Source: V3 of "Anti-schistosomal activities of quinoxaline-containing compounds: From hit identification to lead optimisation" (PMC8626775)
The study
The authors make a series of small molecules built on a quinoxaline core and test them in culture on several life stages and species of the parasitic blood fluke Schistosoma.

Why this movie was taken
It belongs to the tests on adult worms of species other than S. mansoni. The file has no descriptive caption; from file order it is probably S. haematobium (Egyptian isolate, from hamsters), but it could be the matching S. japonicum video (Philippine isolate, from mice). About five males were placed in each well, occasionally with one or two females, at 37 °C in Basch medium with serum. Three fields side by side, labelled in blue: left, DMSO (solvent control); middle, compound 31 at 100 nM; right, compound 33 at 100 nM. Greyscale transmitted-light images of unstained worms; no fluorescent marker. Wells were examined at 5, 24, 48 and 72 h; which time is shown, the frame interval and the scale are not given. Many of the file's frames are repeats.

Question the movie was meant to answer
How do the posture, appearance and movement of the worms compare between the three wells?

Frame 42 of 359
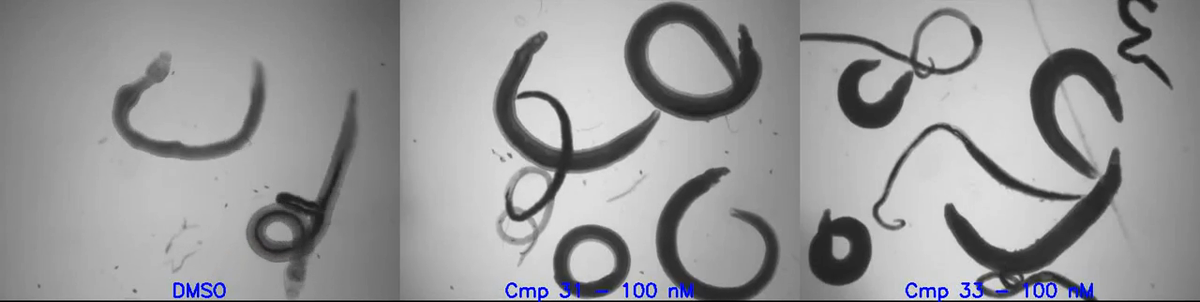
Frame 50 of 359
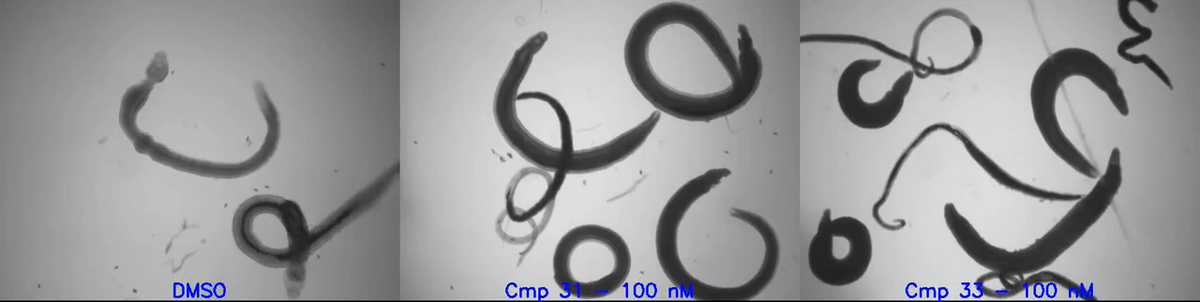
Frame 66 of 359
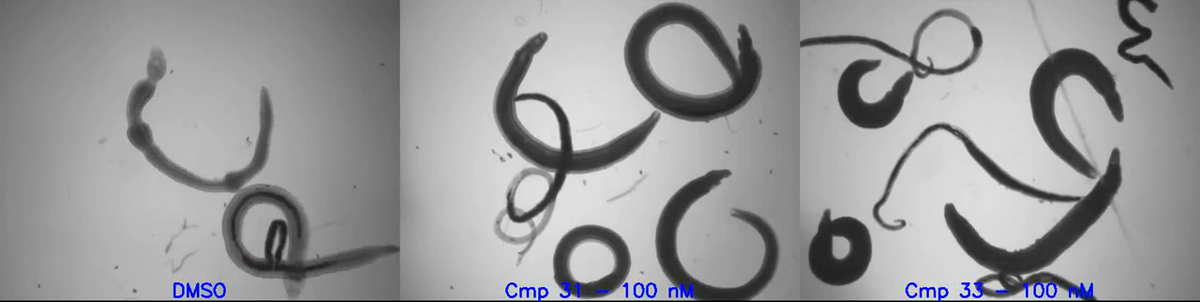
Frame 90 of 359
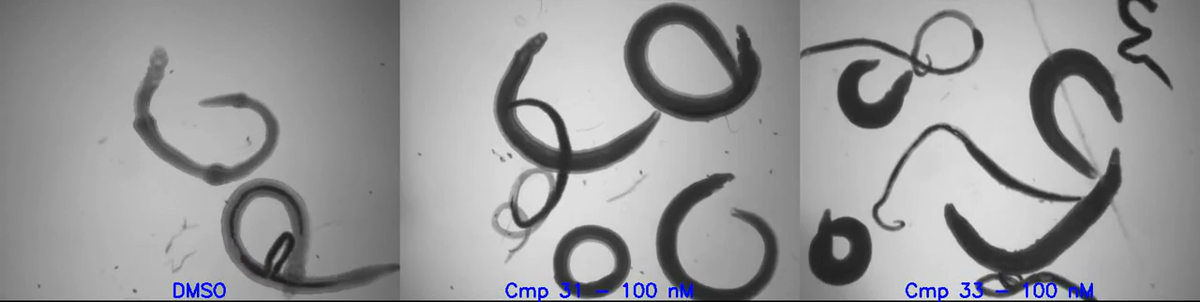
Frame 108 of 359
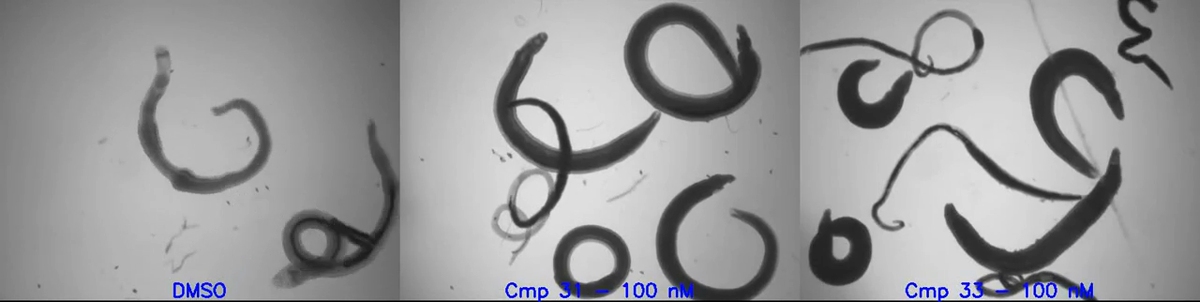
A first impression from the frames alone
A repeating slow-curl, fast-recoil stroke survives in a male that has otherwise stopped bending. Seen: the notes record about 15 outward recoils of this tapered end, roughly every 23 frames, each after a slower inward curl, while the rest of the arch holds and nearby males barely move. Inference: slow loading with quick release, at a fairly constant interval, resembles a local relaxation oscillator (a pacemaker in nerve or muscle), or an end that repeatedly sticks and slips against the dish. It suggests rhythm generation can outlast coordinated whole-body bending. It cannot be said whether the end is head or tail. Each view is held for about six frames, so the true rhythm could be faster and aliased.

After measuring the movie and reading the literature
One drugged fluke keeps a regular weak stroke
In a dish where a drug candidate has nearly stopped the worms, one male blood fluke out of four keeps lengthening and pulling back one narrow end at a fairly steady beat, and the rest of its body flexes slightly in time, so the movement is not confined to that end.

What cannot be tested comes first. The film gives no frame interval, shows the worm only under drug, and has one view per six frames, so cause, pacemaker and any link to compound 33 stay open. The slow-in, fast-out shape is also weaker than described: only 10 of 14 cycles have their largest step on the return, and 7 of 14 have more outgoing than return steps.

The worm is a male lying in an open arch, one of four males in the compound 33 well. One end narrows abruptly after a shoulder and is probably the head, although no sucker is resolved. The other end touches a near-straight male.

The file has 60 distinct views. Tracking the narrow end confirms the first reader's count: 15 returns, 3 or 4 views apart, mean 3.71 views or 22 frames, above shuffled data and with the same peak in four of four quarters. The limb lengthens and shortens as well as bending. Steps pooled over the movie are asymmetric beyond phase-randomised data. No views repeat, and debris and the touching male do not share the beat, so loop, drift and shake are unlikely. A thin worm beside the head does share it faintly, perhaps through the medium.

The main correction is that the rest of the arch does not hold. In 15 returns the shoulder moves in the same view 15 times, the mid-arch 14, and the tail limb 11 to 12. The mid-arch and tail limb run about a quarter of a view ahead of the tip, which speaks against a head that merely tugs a passive body. The lead is small, and it would reverse if a faster rhythm were aliased. A rhythm confined to the end is therefore not supported; a weak whole-body movement, largest at one end, is.

The beat is not general. It is found in 1 of 8 treated males in this movie and in none of the moving tiles of the compound 33 well in the sister movie; one compound 31 male and one compound 33 female show slower bands.

The paper plots residual movement of about 4 to 15% under compound 33 from 24 h, as well averages, and no rhythm was found in its text or the available supplements. Its descriptor table was not available. The nearest paper opened, PMC3894222, describes repeated shortening and elongation as the main movement of larvae. What is left as new is the regular timing in one nearly still adult. The likely reading is an ordinary movement made visible because larger bends have gone. Filming at a known high rate, before and after dosing, would decide the rest.

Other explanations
1. Local head oscillator with the arch tugged passively: about 20%. For: largest amplitude at the head. Against: mid-arch and tail limb do not lag but slightly lead.
2. Aliasing of a faster rhythm: about 25% (overlaps with the others). A true period of 1.36 views gives the same record with slow and fast reversed. The rhythm survives, but its rate, the slow/fast order and the lead do not.
3. Stick and slip against the dish or neighbour: about 10%. The moving tip is free of visible contact, but the other end touches the near-straight male. Change of length points to muscle but does not exclude sticking.
4. Pushed by flow or by another worm: about 5%. For: the wavy worm shares a faint beat, though the target may be driving it. Against: touching male and debris do not.
5. Loop, codec or stage shake: about 2%.
6. Effect specific to compound 33: cannot be tested; 1 of 4 males in one well, 0 in the sister movie, and solvent worms swing too widely for the same test.

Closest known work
Nearest: PMC3894222 (opened, passages). S. mansoni larvae move mainly by repeated shortening and elongation, counted per minute; adults filmed at 3 frames/s. Same: repeated length change as a basic schistosome movement. Left as new: its regular timing in one adult male that is otherwise almost still under compound 33.
PMC3542114 (opened, passages): adult S. mansoni make about 7 gross movements per minute, raised to 41.5 by forskolin. Differs: described as random, and increased rather than residual.
PMC2919380 (opened, passages): peptide-driven contraction of schistosome muscle fibres; cites raised contraction frequency in Fasciola strips. Differs: no whole-worm rhythm.
PMC8626775 (source, opened): residual mean movement only.

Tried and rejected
Loop test: no repeated views. Tile search of treated wells in both adult movies for the same beat: no second worm near 3.7 views. First patch on the wavy worm overlapped the target; redrawn, it keeps a faint beat. Automatic neck landmark jumped between two bins and was dropped; an earlier length from an arbitrary origin was replaced by a midline length. First-component analysis without removing slow drift hid fast motion. Per-cycle test of the asymmetry came out weak. Literature searches for head-only residual movement and adult rhythm gave no direct match.

